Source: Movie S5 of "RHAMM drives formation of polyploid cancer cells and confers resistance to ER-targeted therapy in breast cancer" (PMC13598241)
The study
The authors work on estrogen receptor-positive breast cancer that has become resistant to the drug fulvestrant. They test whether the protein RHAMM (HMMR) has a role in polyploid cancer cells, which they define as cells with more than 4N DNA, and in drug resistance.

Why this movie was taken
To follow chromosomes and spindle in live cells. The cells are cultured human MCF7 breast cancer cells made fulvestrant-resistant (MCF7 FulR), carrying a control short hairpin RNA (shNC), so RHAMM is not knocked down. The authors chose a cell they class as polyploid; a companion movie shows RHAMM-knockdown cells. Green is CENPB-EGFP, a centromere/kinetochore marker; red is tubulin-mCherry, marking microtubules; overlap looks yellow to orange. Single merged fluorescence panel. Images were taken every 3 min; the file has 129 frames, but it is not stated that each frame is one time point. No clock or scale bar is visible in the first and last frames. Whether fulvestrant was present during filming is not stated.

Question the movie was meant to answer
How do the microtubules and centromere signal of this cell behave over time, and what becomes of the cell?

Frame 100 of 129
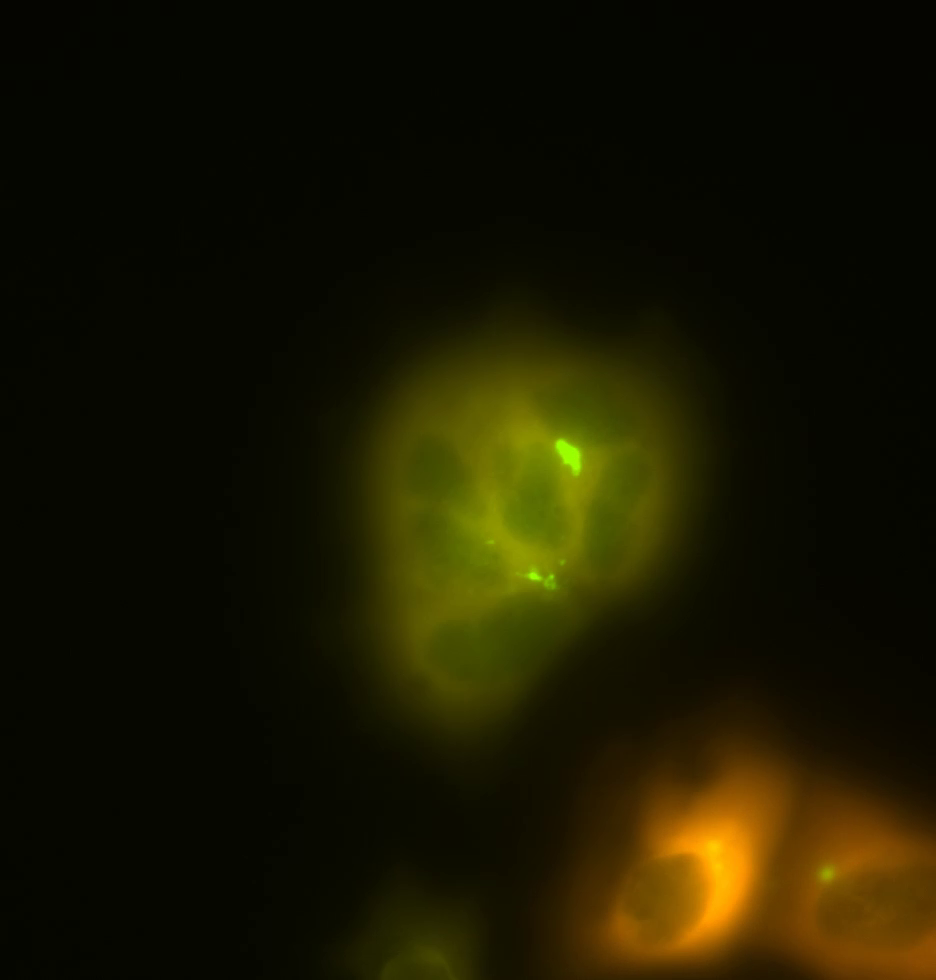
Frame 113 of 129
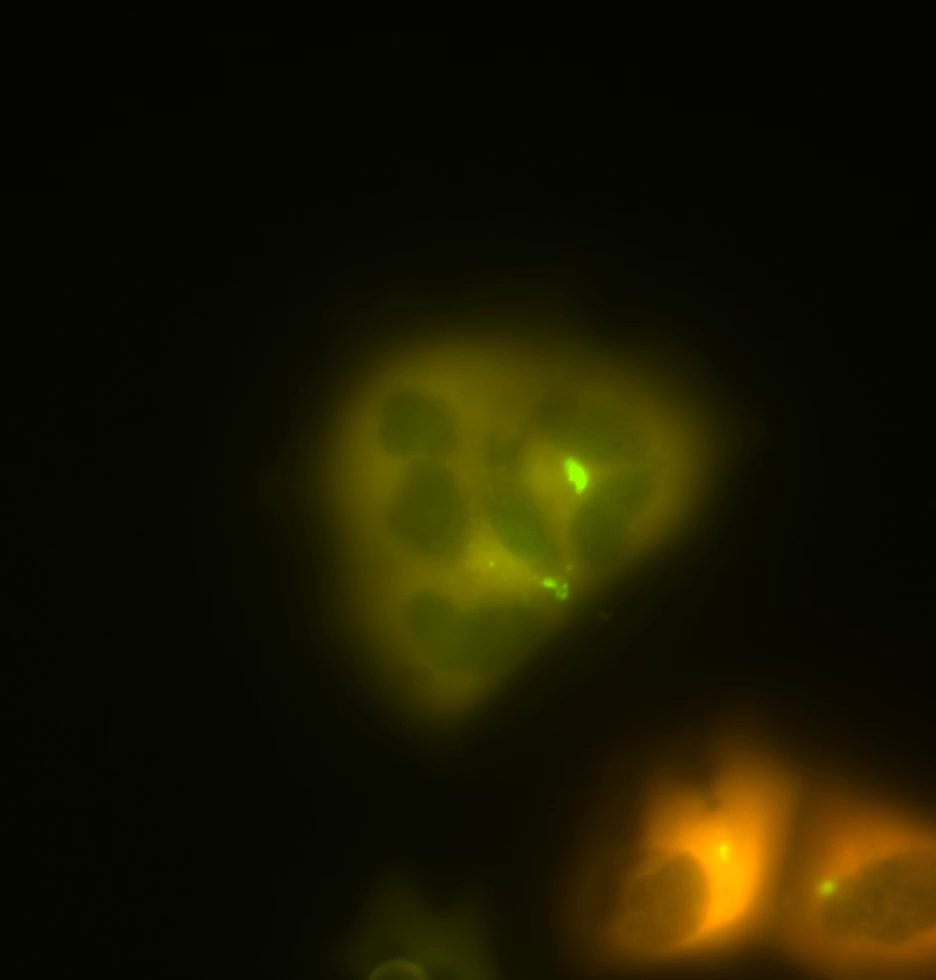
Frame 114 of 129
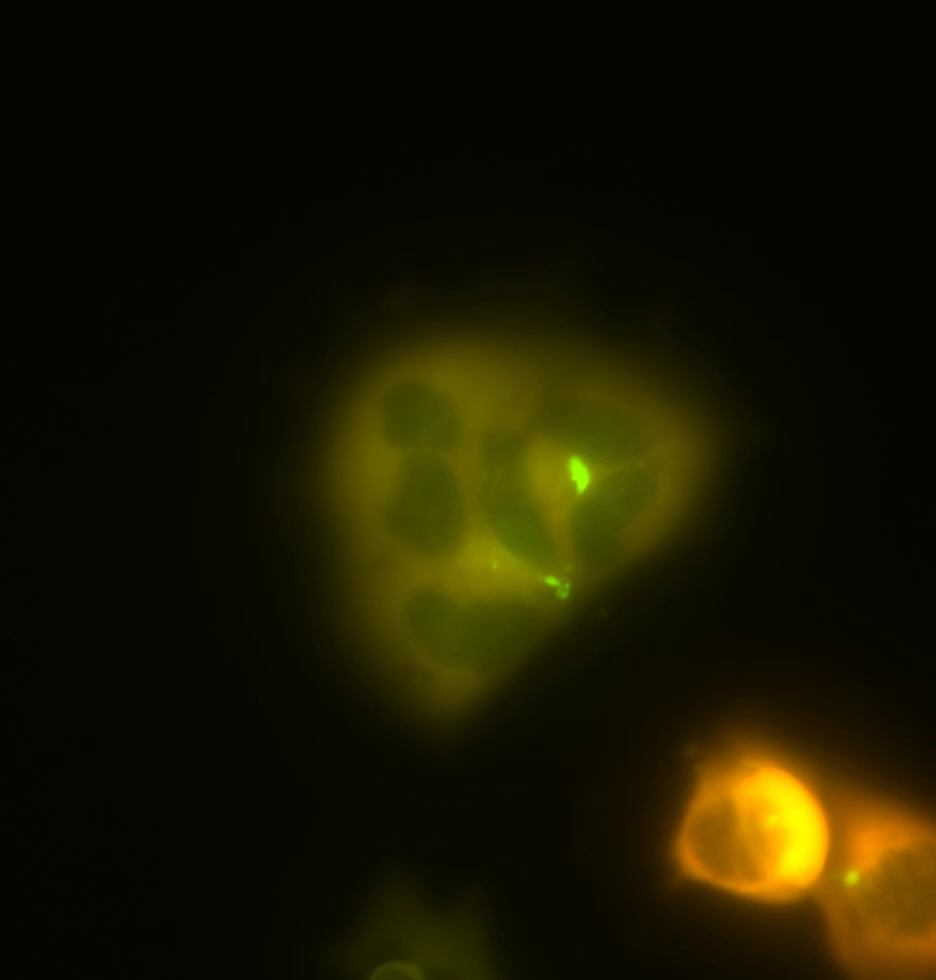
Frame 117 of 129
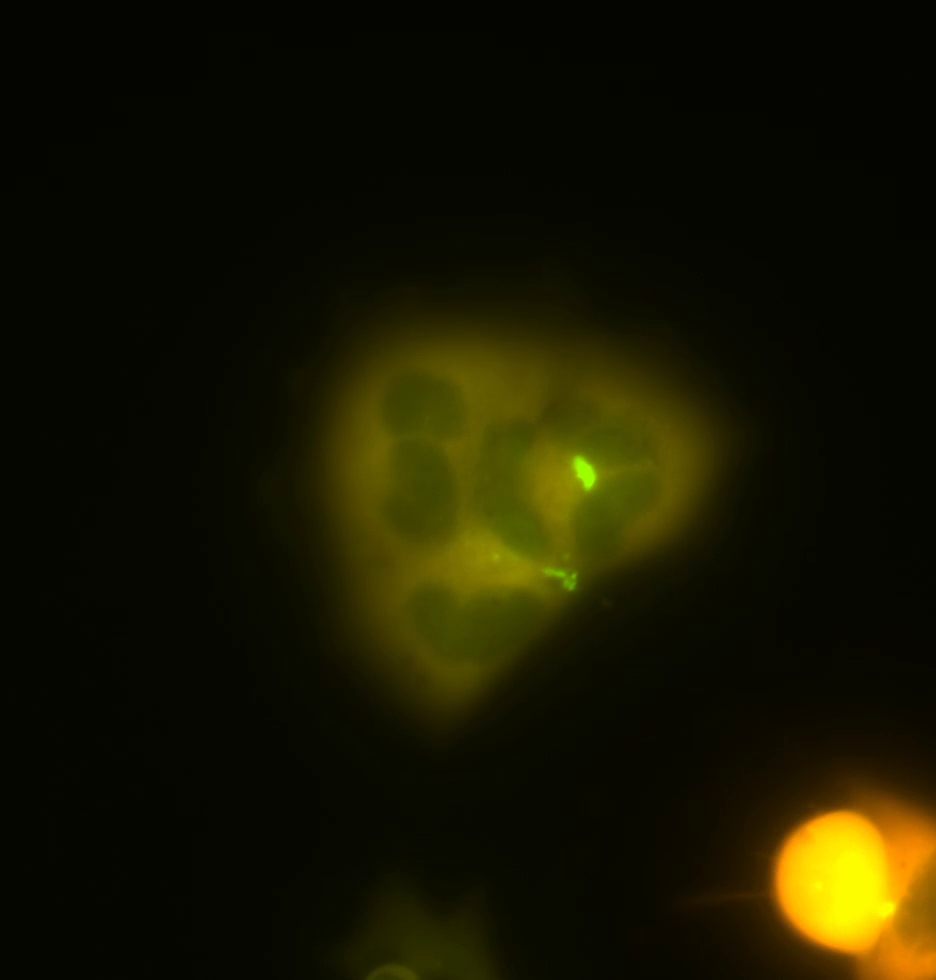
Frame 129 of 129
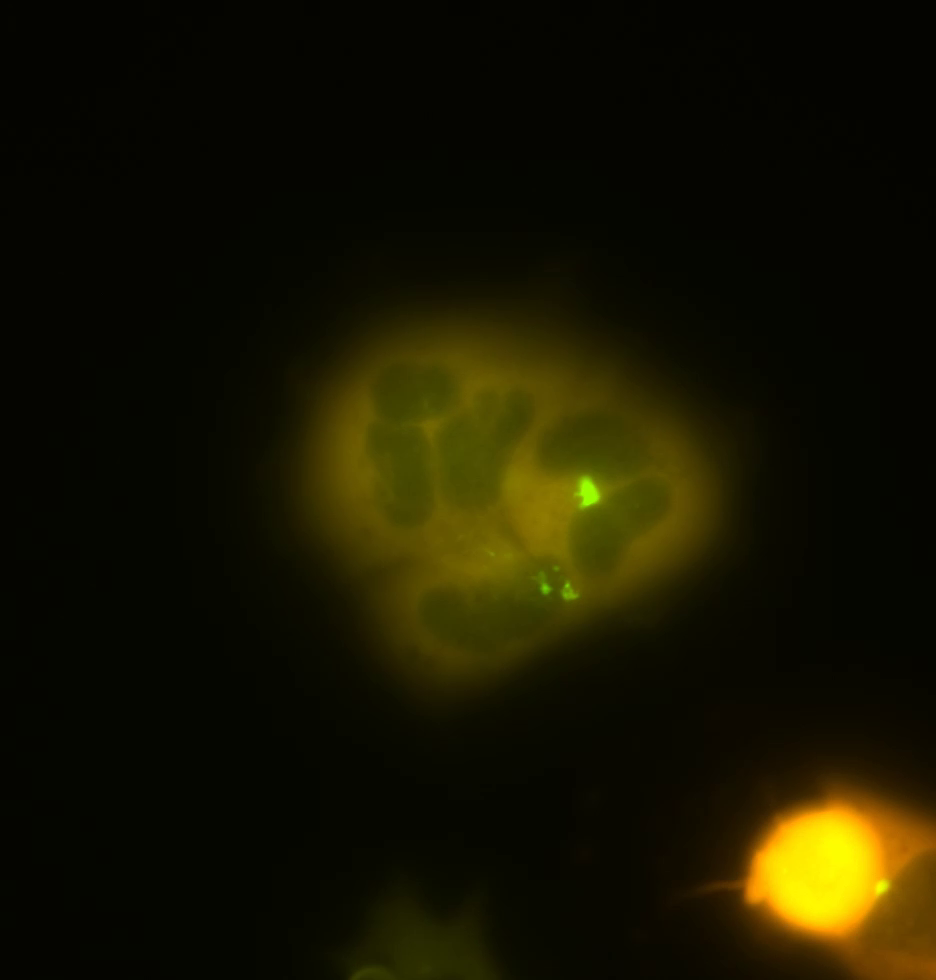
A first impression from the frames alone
Possible delayed partition into three unequal multinucleated territories after the lobes had re-merged. Frames: deep lobes at 66-68 merge into one smooth outline by about 72. From about 125 a notch and dim band form above the lower nucleus, and a second line runs beside the central nucleus. Cytoplasm on the clump side of the central nucleus already looks brighter and sharply stepped by about 107-118, so this line may be older than the late notes imply. The lines would divide the nuclei into groups of one, two and three. Inference: daughters may have been separate, or joined by bridges, since the multipolar cleavage and only become visible as they flatten. That would be division of a polyploid cell into unequal multinucleated offspring rather than failed cytokinesis. Folds between bulging nuclei remain possible.

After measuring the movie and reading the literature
Giant cancer cell's three offspring re-separate slowly
One multinucleated breast cancer cell pinches into about three lobes, packs into what looks like one mass, and then shows faint, incomplete borders between groups of three, two and one nuclei, which fits the authors' own statement that it divided into three daughter cells.

What is missing comes first: there is no membrane marker, no test of cytoplasmic exchange and no later footage, so this movie cannot show that the offspring are separate cells. All of this concerns one cell.

The mitotic cell stays round until frame 64 and breaks into about three in-focus lobes at 67-69, with some material out of focus. By 72-74 they have packed into one smooth ovoid (solidity 0.993, then as low as 0.958, then 0.992). The interior is saturated from about frame 21 to 77, so the state of the borders there is unknown. After flattening, six nuclei lie in groups of three, two and one.

Both late lines are in the pixels. The one beside the central nucleus dips in both channels (red 122, 108, 138 at frame 129) and has cytoplasmic colour at 129, less clearly at 125. The other is a notch at the left margin whose band fades inward and is gone at x=500. When all cytoplasm is searched without choosing a line, these are the two longest dark ridges at 128-129, and both are present in 6 of 6 frames from 124. They are weak, do not join, and partly fail a stricter cut. The brighter clump side at 107-118 is a nuclear edge, not an older border.

Movie S4 shows one comparable cell in transmitted light: a cluster of lobes, a compact mass, lines between nuclei, then clearly separate progeny. That is 1 of 5 other movies. Movie S1 points the other way in one case, with large progeny appearing to come together again. The knockdown movies S2 and S6 show bipolar division at the frames sampled.

I put daughters formed by cleavage and held together at 70%, regression with folds at 25%, true late partition at 4%, artefact at 1%.

The source paper already states that this cell 'divided into three multinucleated daughter cells'. Fig. 3H is not supplied; Fig. S4, viewed, is a different experiment. Multipolar division of multinucleated cells with partial re-fusion is published (PMC4891019), as is multipolar division of polyploid MCF-7 cells (PMC6721694). What is left is a description of timing, and a caution that offspring should be counted late, not at the compacted stage. Interest is low.

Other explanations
1. Failed cytokinesis: furrows regressed and the lines are folds or thin cytoplasm between bulging nuclei of one cell. About 25%. For: smooth outline at 72-84, incomplete lines, documented regression and fusion after multipolar division (PMC4891019), and large upper progeny in Movie S1 that appear to come together at frames 66-92 (1 case). Against: both lines persist for 6 of 6 final frames with cytoplasmic colour at the end, and the authors' account. A mixed outcome, with one border real and one lobe pair re-fused, is not excluded and is divided between this and the main reading.
2. New partition of a re-merged syncytium hours later (late cellularisation). About 4%. No constriction is seen, and nothing separates it from contact lines coming into view.
3. Imaging artefact (splice, drift, compression). About 1%: both lines recur over six frames and in both channels. Saturation does hide the earlier history.

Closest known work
Nearest: PMC13598241 (opened, source): same cell, same conclusion of three multinucleated daughters. What is left beyond it is only a description of timing: compaction by about frame 72 and faint borders from about 119-129.
PMC4891019 (opened): multinucleated cells divide multipolarly into 2-4 daughters, which often fuse; three-way division with fusion to two that finish cytokinesis. Same kind of event; differs in asbestos exposure and cell lines (RPE-1, LC-HK2).
PMC6721694 (opened): polyploid MCF-7 and MGC-803 cells dividing multipolarly after heat stress; same parental line, different trigger.
PMC13325660 (opened): spontaneous tripolar mitosis, about 75% of one progeny class polyploid, attributed to cytokinesis failure during or after it.
PMC9957731 (opened): polyploid giant cancer cells with multipolar endomitosis and partial internal cellularisation, nearest to true late partition; different system, with a membrane marker.
PMC2289843 (opened): chromosome segregation in multipolar cancer mitoses; not about borders.

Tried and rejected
G/R ratio as a test of separate cytoplasms: equal in all territories, so no answer. Dark-ridge filter as an absence test before mitosis: zero in frames 1-17, but it also misses the visible contact between two neighbouring cells there (0.014-0.022, zero pixels), so the zero does not count; it finds that contact in the later frames tested, 88 on. With the first, stricter threshold the claimed lines were at or near the cut-off: notch line 0.025-0.029 at 124-128, below the 0.03 cut, and zero ridge pixels in the main cell at 127; only the lower cut in a check shows both lines in every frame. Outline solidity as a test of the late notch: 0.97-0.986 over 96-129, no step at 125. Early brightness step as an older border: rejected, a nucleus lay there.

